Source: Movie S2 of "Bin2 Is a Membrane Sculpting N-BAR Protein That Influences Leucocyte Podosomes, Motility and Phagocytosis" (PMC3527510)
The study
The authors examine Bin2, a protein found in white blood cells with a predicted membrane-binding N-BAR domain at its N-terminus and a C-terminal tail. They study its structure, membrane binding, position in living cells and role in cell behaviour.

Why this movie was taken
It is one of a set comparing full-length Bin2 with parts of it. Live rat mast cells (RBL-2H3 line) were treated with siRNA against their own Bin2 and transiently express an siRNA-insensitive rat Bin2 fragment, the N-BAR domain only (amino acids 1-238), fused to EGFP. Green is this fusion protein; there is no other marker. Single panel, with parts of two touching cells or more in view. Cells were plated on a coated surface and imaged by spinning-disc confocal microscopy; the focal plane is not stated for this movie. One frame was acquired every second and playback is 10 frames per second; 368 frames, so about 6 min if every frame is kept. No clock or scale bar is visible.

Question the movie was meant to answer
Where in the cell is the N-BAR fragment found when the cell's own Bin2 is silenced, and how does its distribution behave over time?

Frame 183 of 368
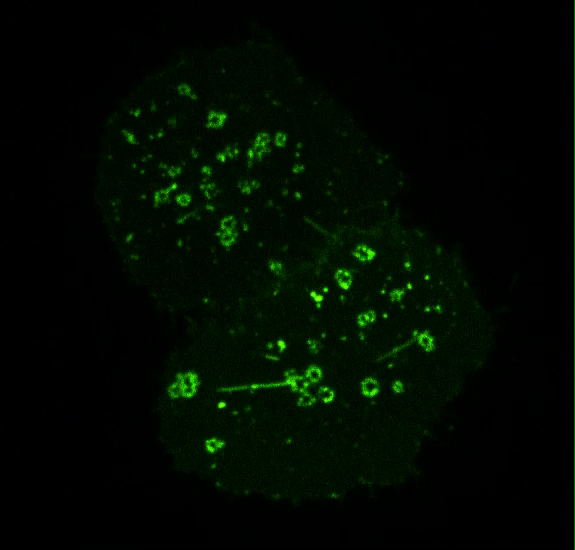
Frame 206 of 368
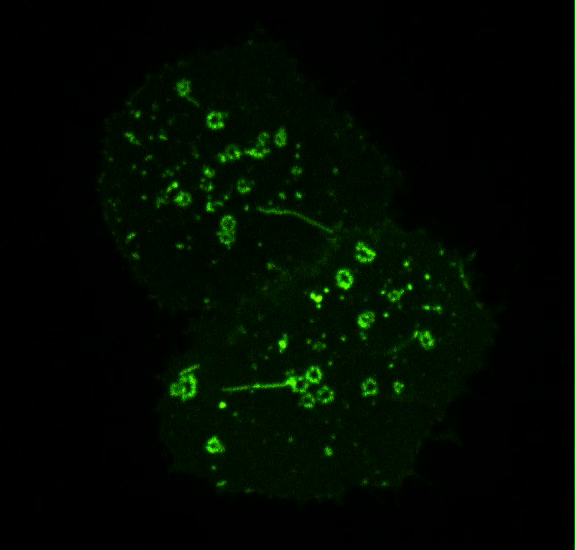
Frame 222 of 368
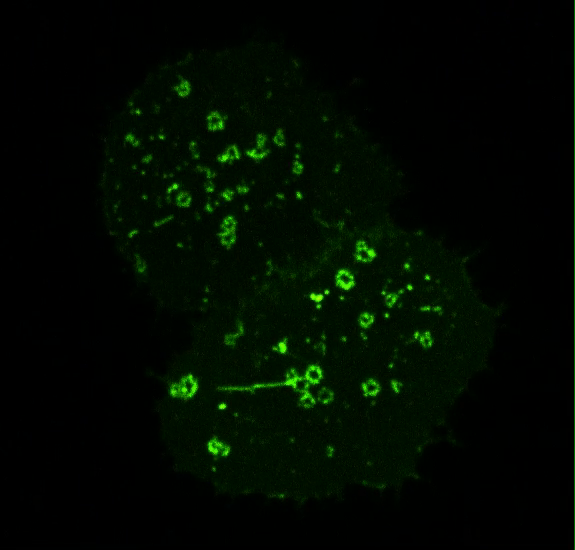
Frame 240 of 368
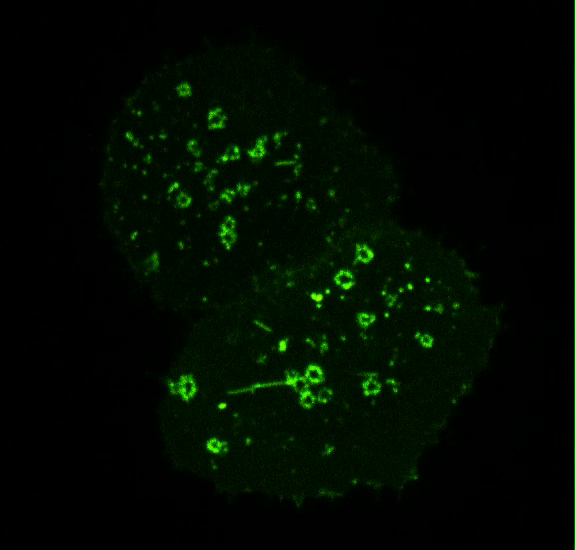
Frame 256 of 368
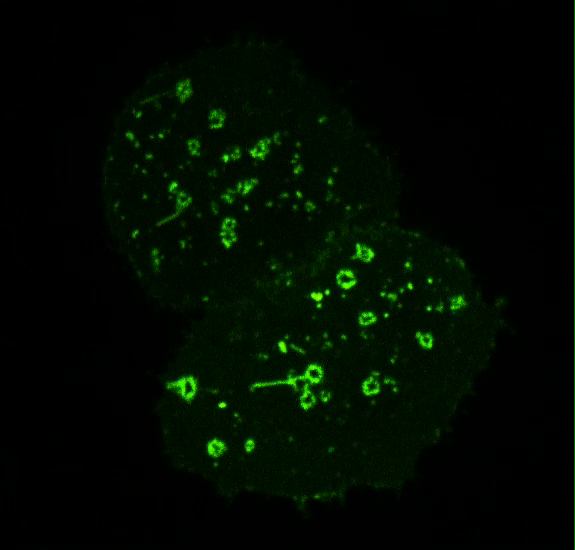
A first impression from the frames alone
Tubules from separate sites point toward one focus per cell, in the lower cell the ring cluster. In the lower cell the edge-ring tubule (about 179-200), the recurrent rod from the contact side (237-368), the tubules from the ring below the contact (277 and 357-359) and the flank-ring tubule (316-368) all point roughly at the cluster holding the persistent tubule. In the upper cell several late strands end at one inner ring. The notes describe inward growth, but not a shared focus. Bin-type tubes are known to be extendable along microtubules by motors. A common focus would suggest a radial microtubule array with dynein-type pulling, and a cluster sitting near the organising centre. That would make the N-BAR tubules a readout of cytoskeletal polarity rather than random products of overexpression. The focus and its cause are inferred from a few axes.

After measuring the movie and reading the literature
Bin2-coated membrane tubes line up with cell centre
In one of two mast cells making a fluorescent membrane-bending protein, 16 of 22 thin tubes lay along lines through the middle of the cell, as if on a radial track system, although some grew outward and no tracks were imaged.

First, what is missing: no tubulin, centrosome or actin was imaged and no drug was used, so the cause cannot be tested here, and the construct itself is uncertain.

The green protein marks podosome rings, and thin straight tubes, many from these rings, grow, retract and regrow on the same line. The first reader saw that tubes from separate sites point to one place. This holds clearly in one of two cells, but the place is better described as the cell centre than as the ring cluster.

In the lower cell 16 of 22 refined axes pass within 15 px of one point, against 8 by chance, and no random or shuffled set in 1,000 matched the median miss (9 against 31 px). With one axis per site, 12 of 17 do (P 0.003 or less). A detector with no hand choice agrees more weakly (21 events, P 0.004-0.046). Against this, the 11 per-site axes outside six main tubules are not convincing (P 0.04-0.19), several axes miss widely, and curation and repeats make P values optimistic. In the upper cell the hand set converges (10 of 16), but the automatic angle test does not (P 0.09-0.12) and the focus is poorly fixed.

The lower focus is about 5 px from the cell centroid. The cluster fits less well (24.8 against 17.2 degrees), though one bootstrap measure includes it. Tubes do not follow the edge normal (44 degrees, the random value). Tips move inward in 12 of 17 lower-cell tubes and outward in 4, including the long-lived tubule. A pure inward pull therefore does not explain all.

The best reading is radial cytoskeletal guidance, probably by microtubules. Rough tip speeds of 0.2-0.4 um/s do not single out dynein. A central focus is what an ordinary interphase cell would give, so it does not place the organising centre at the ring cluster.

The passages read in the source report tubulation in vitro and in COS-7 cells, and podosome localisation here, not tubule direction. The nearest opened paper shows membrane tubes pulled toward centrosomes in worm embryos, dependent on dynein; dynein elongation of endocytic tubes is also known. What is left as new is the setting: podosome rings in a mast cell.

One caution matters more than the geometry. By eye, the Fig 4C panel labelled Full-length is this movie's lower cell near frames 38-42, yet the movie is captioned N-BAR. One label appears wrong, and the correction could not be opened. No claim should rest on the N-BAR fragment alone making the tubes. The next test is tubulin and centrosome imaging with nocodazole and a dynein inhibitor, in cells of verified construct.

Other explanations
1) Chance plus site geometry: about 10% for the lower cell, since random and permuted axes at the same bases do worse; about 30% for the upper cell. My curation followed the prompt and repeats are not independent, so P values are optimistic.
2) Growth at right angles to the nearest edge: about 5%; mean deviation 44 deg in the lower cell and 43 in the upper, the random value.
3) Actin or tension between podosomes: about 20%. Several tubes start at rings and a few end at other rings; no actin channel, so untested.
4) Attraction to the ring cluster: about 10%; worse angular fit than the centroid, and its own tubule leaves outward, but not excluded by one bootstrap measure.
5) Drift or display artefact: about 1%; small drift, and tubes appear at different times.

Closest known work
Nearest opened: PMC2924899, worm embryo membrane tubes pulled from the membrane toward centrosomes, fewer after dynein RNAi, about 0.9 um/s. Same: tubes pointing at one centre, growing and shrinking. Differs: mitotic embryo, no BAR coat, identified centrosome. PMC5576516 (opened): dynein elongates toxin-containing endocytic tubes, and BAR scaffolds with motors cut tubes; no podosomes, no focus map. PMC7070051 (opened): BIN1 at membrane invaginations of the podosome ring; no long tubes in the passages read. PMC7725609 (opened for a word search, a check, no match). PMC7090928 (abstract only): motor-independent remodelling by microtubule ends. PMC6912536 (abstract only): GRAF1 tubes in T cells. Left as new: tubes from podosome rings lining up with the centre of a mast cell, in one cell clearly.

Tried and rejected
A first line detector gave too many false hits from ring chains and edges. A second version returned no output and was replaced by a faster one. Edge-normal and ring-cluster foci fit less well than the centroid. Threshold tip traces are rough because crossing rings and puncta cause jumps. Movie S1 was dropped as a construct control because labels conflict. Two candidate axes were dropped because the refined line had almost no signal. No paper found maps podosome-borne tubes to one focus.

